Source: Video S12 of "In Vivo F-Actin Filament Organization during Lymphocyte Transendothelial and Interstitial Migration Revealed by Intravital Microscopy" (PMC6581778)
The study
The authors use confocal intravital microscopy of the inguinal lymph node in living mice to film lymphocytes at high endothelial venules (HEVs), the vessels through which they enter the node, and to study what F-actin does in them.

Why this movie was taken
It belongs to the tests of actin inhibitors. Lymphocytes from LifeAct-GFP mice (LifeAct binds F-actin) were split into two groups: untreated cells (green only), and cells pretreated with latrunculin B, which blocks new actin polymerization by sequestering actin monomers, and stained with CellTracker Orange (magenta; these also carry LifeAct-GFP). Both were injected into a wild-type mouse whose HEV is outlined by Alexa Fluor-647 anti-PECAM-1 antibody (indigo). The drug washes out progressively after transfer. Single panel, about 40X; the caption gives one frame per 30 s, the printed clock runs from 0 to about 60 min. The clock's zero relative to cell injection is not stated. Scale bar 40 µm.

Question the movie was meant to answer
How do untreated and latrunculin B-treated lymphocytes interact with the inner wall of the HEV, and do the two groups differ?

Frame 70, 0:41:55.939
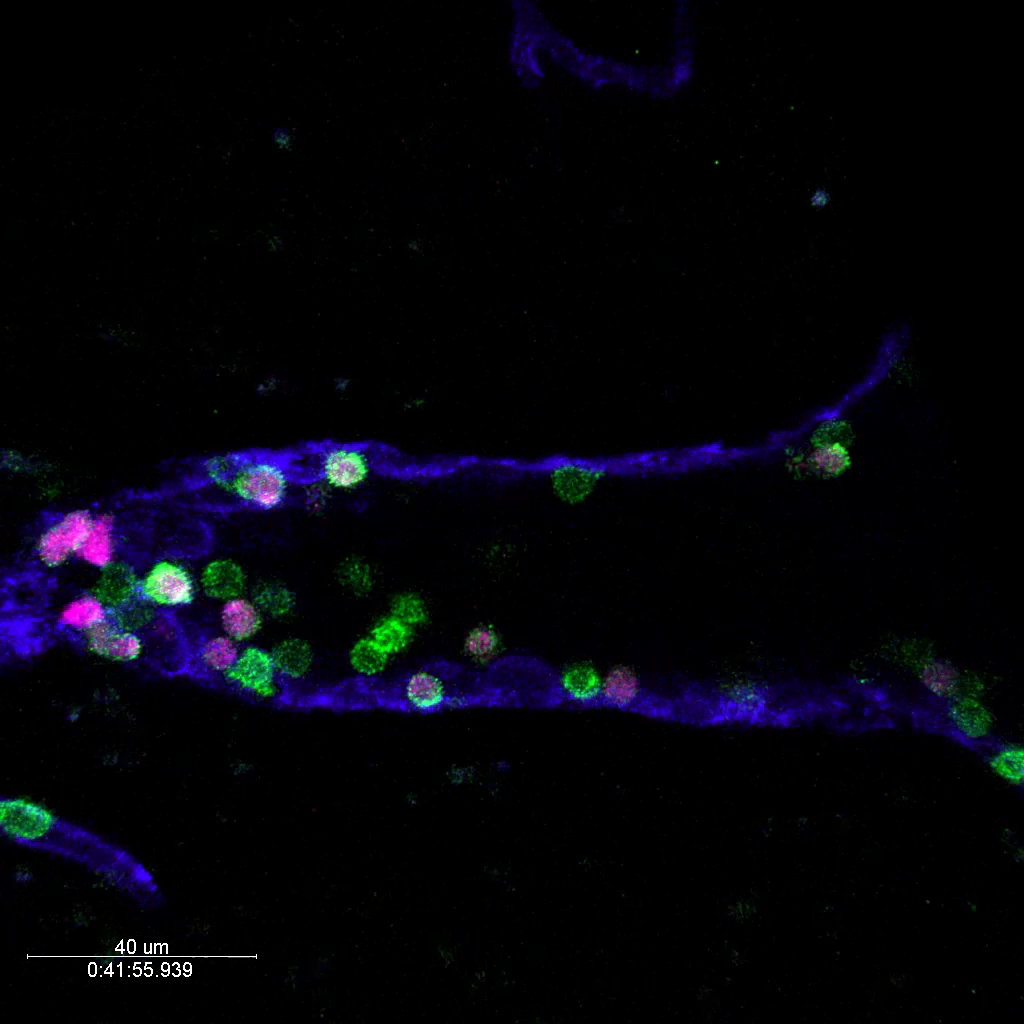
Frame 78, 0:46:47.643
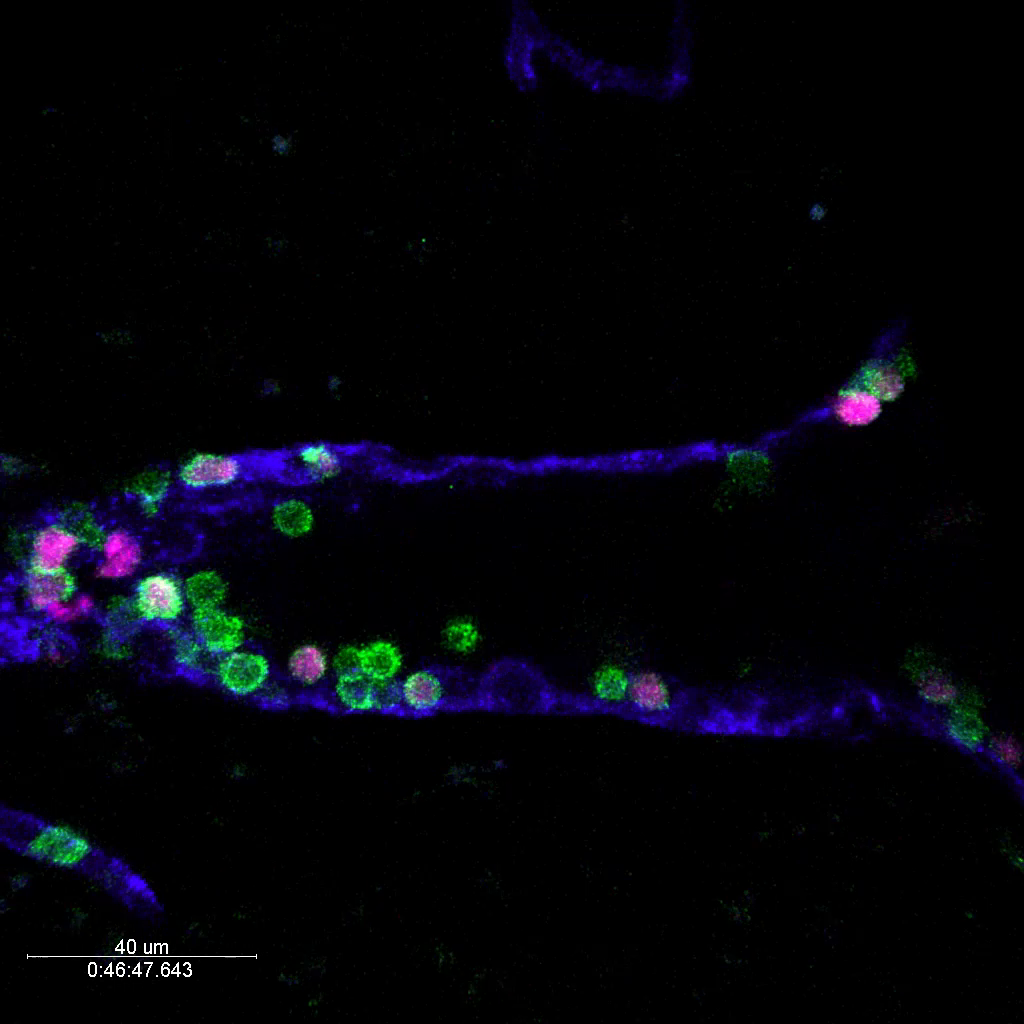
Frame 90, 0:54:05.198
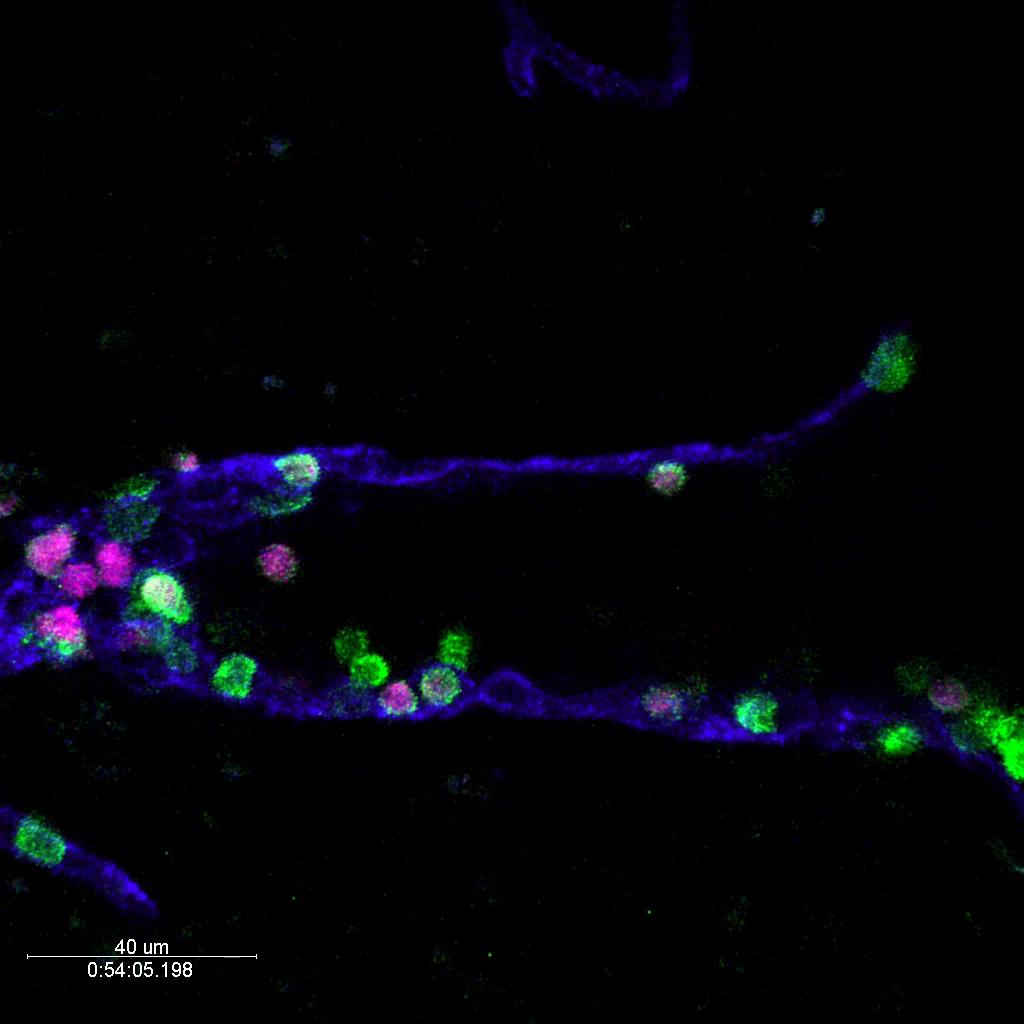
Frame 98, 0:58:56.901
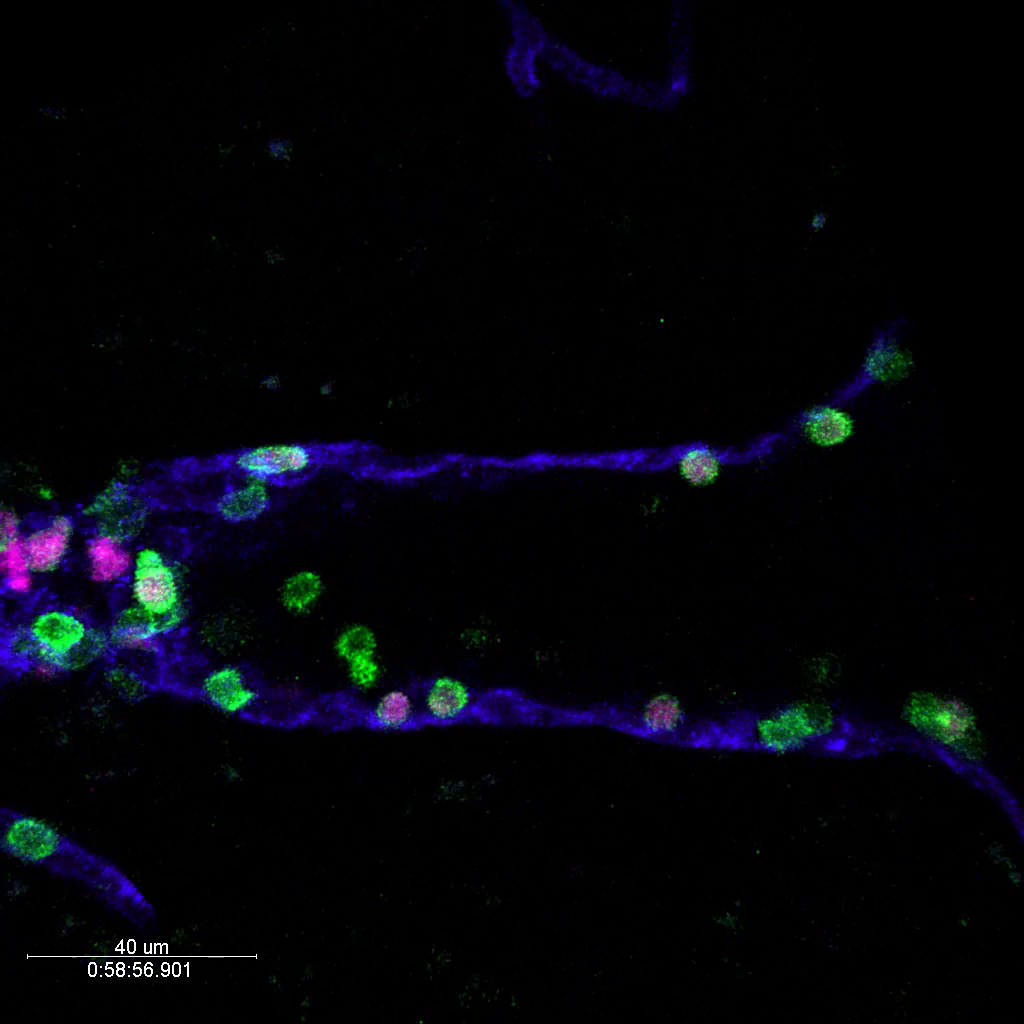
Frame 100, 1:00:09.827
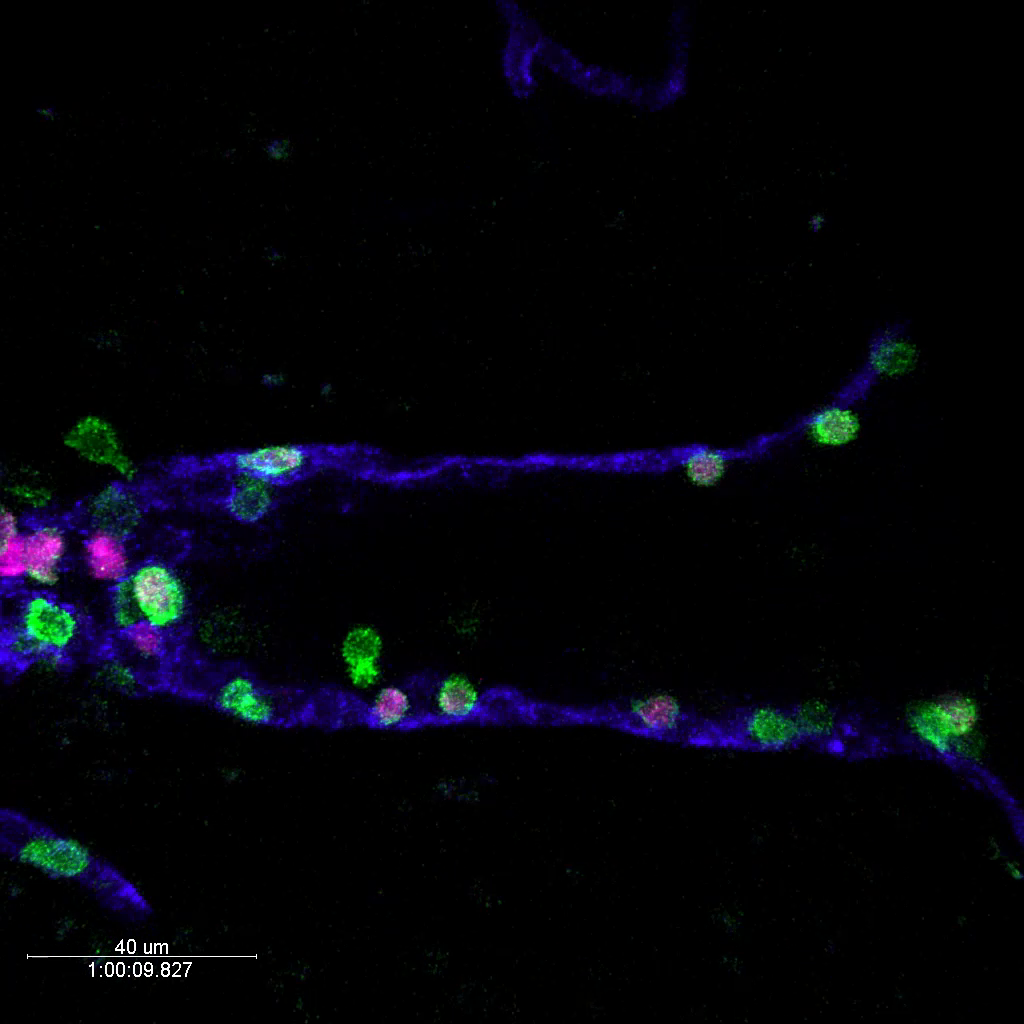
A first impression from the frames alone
Two treated cells travel slowly the same way within the wall, without leaving it. Seen: two LifeAct-rimmed treated cells reach the upper wall by about frame 66-68. Both shift toward the narrow end. The leading one is reduced to a spot at the outer edge by frame 90-91. The other moves about 15 µm between frames 74 and 100, near 1 µm/min, and ends elongated along the wall. Inference: recovering cells may enter the wall and move along it but stall at the exit step, so leaving may need more actin force than entry. The shared direction suggests a channel, a chemokine or adhesion cue, or crawling against flow. The notes treat these cells mainly as single lodging events.

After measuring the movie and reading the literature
Two drug-recovering cells creep to vessel wall's edge
Two lymphocytes recovering from an actin-blocking drug crept about 12-13 µm the same way along a lymph-node vessel wall and both reached its outer edge, one then fading from view; whether either got out cannot be told, and a stall before exit is not supported.

The question that matters, whether a recovering cell can enter the venule wall but not leave it, cannot be settled here. There is no stack, no basement-membrane label, and no treated cell is caught crossing out, in this movie or among two outside cells in the second latrunculin movie.

What is real is the movement. Two of two named cells creep toward the narrow end after wall drift of 1.4-2 µm is removed: the right one 13.4 µm in 15.8 min, the left one 12.3 µm in 11.5 min. But two of two had first moved the other way, so the shared direction belongs to the second half only. Loose cells' large steps run 22 of 26 toward the wide end, so the later movement is probably upstream; flow itself was not measured.

Position was tested three ways. PECAM on the outer side of the left cell falls from 186 to 3 between frames 74 and 78, with PECAM left on the luminal side. I first took that as crossing. The check weakens it: a bright cell masks PECAM in the colour unmixing, and the cell occupies the place of the wall's outer layer, whose edge returns to its old row as the cell shrinks. Measured against that edge, the left cell ends 1.2-2.3 µm beyond it, with a loose reference, and the right cell 0.5-0.7 µm beyond it at frames 98-100; five of six other wall-adjacent detections stay inside. So both reach the outer edge. Leaving is neither shown nor ruled out.

A stall is still the weaker reading. The right cell narrows with its actin-bright side forward, enters a lens between PECAM lines, pauses, and is moving again when filming stops. About ten minutes in the wall is shorter than the 21±18 or 30±22 min that untreated cells spend in the perivascular channel. An untreated cell turned with the left cell and went the same way ahead of it, so the route is not special to treatment. A long-staying untreated cell I had used for comparison proved luminal and is withdrawn.

The source paper reports pockets with variable dwell, slow crossing under latrunculin and recovery in about an hour; figures S6 and S7 do not show wall tracks. Hot spots and wall crawling are published, as is poor movement beneath endothelium in Arp2/3-deficient neutrophils.

Delayed but ordinary crossing during washout fits best, about 75%. The slow speed, two treated cells against one untreated neighbour, is only a lead.

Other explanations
1) Stall at exit because leaving needs more actin than entry: about 8%. For: A pauses about 4 min at the outer edge; 0 of 2 cells is seen in the parenchyma; 0 of 2 S13 cells was seen crossing. Against: B is still advancing at frame 100; each is followed in the wall only about 10 min, shorter than the published 21±18 or 30±22 min for untreated cells. No matched exit-time comparison was made. My earlier comparator (a long-staying untreated cell) is withdrawn: at frames 1-25 its PECAM is mainly outer (119-169 against 25-61), so it is luminal.
2) Both stay luminal, over a tangential or folded wall, with depth misread: about 15%. For: thin section, masking. Against: B's PECAM on both sides; 2 of 2 outer edges end at or past the wall edge, while 5 of 6 other wall-adjacent detections on the straight wall, pooled over sampled frames, lie 1.1-3.9 µm inside (the sixth is +0.9).
3) Upstream crawling as cause of the shared direction: untested. Large steps of mixed loose cells run 22 right, 4 left, so flow is probably toward the wide end and the later moves upstream; but both cells moved downstream first.
4) Drift: accounts for 1.4-2 µm only; rejected as the main cause.
5) A dies or moves laterally out of plane: not excluded. Global bleaching or focus loss is unlikely since B and the wall keep their signal.

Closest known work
Nearest: PMC9715433 (opened): untreated T and B cells cross HEV endothelium, crawl in the perivascular channel and cross reticular cells at hot spots. Same steps and shared sites; differs in no actin drug and faster crawling (5.3 and 4.1 µm/min).
PMC6581778 (opened, source): pockets, slow crossing and recovery reported; these tracks not.
PMC8202084 (opened): ARPC1B-deficient neutrophils in vitro cross with a minor defect but barely move beneath endothelium; already close to the first reader's hypothesis, in another cell and system.
PMC5810271 (opened): T cells flatten and slow in subendothelial crawling in vitro; no actin inhibitor in the passages read.
Left as new: two individual tracks only.

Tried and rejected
Drift as main cause. PECAM flip as proof that A is outside the endothelium: rejected after the wall-edge check. Long-staying untreated cell as an in-wall comparator: withdrawn. S13 as proof of exit: weakened; of 23 tracks outside the outline most are debris, other vessels or mask edge, about 2 are treated cells near the HEV, none seen crossing. Magenta above the upper wall after A: none, though the same measure finds green cells at frames 42-43 and 100. Whole-field tracking was fragmented; no group comparison of wall dwell was made. Frame 88 mask of B is merged with a green cell.

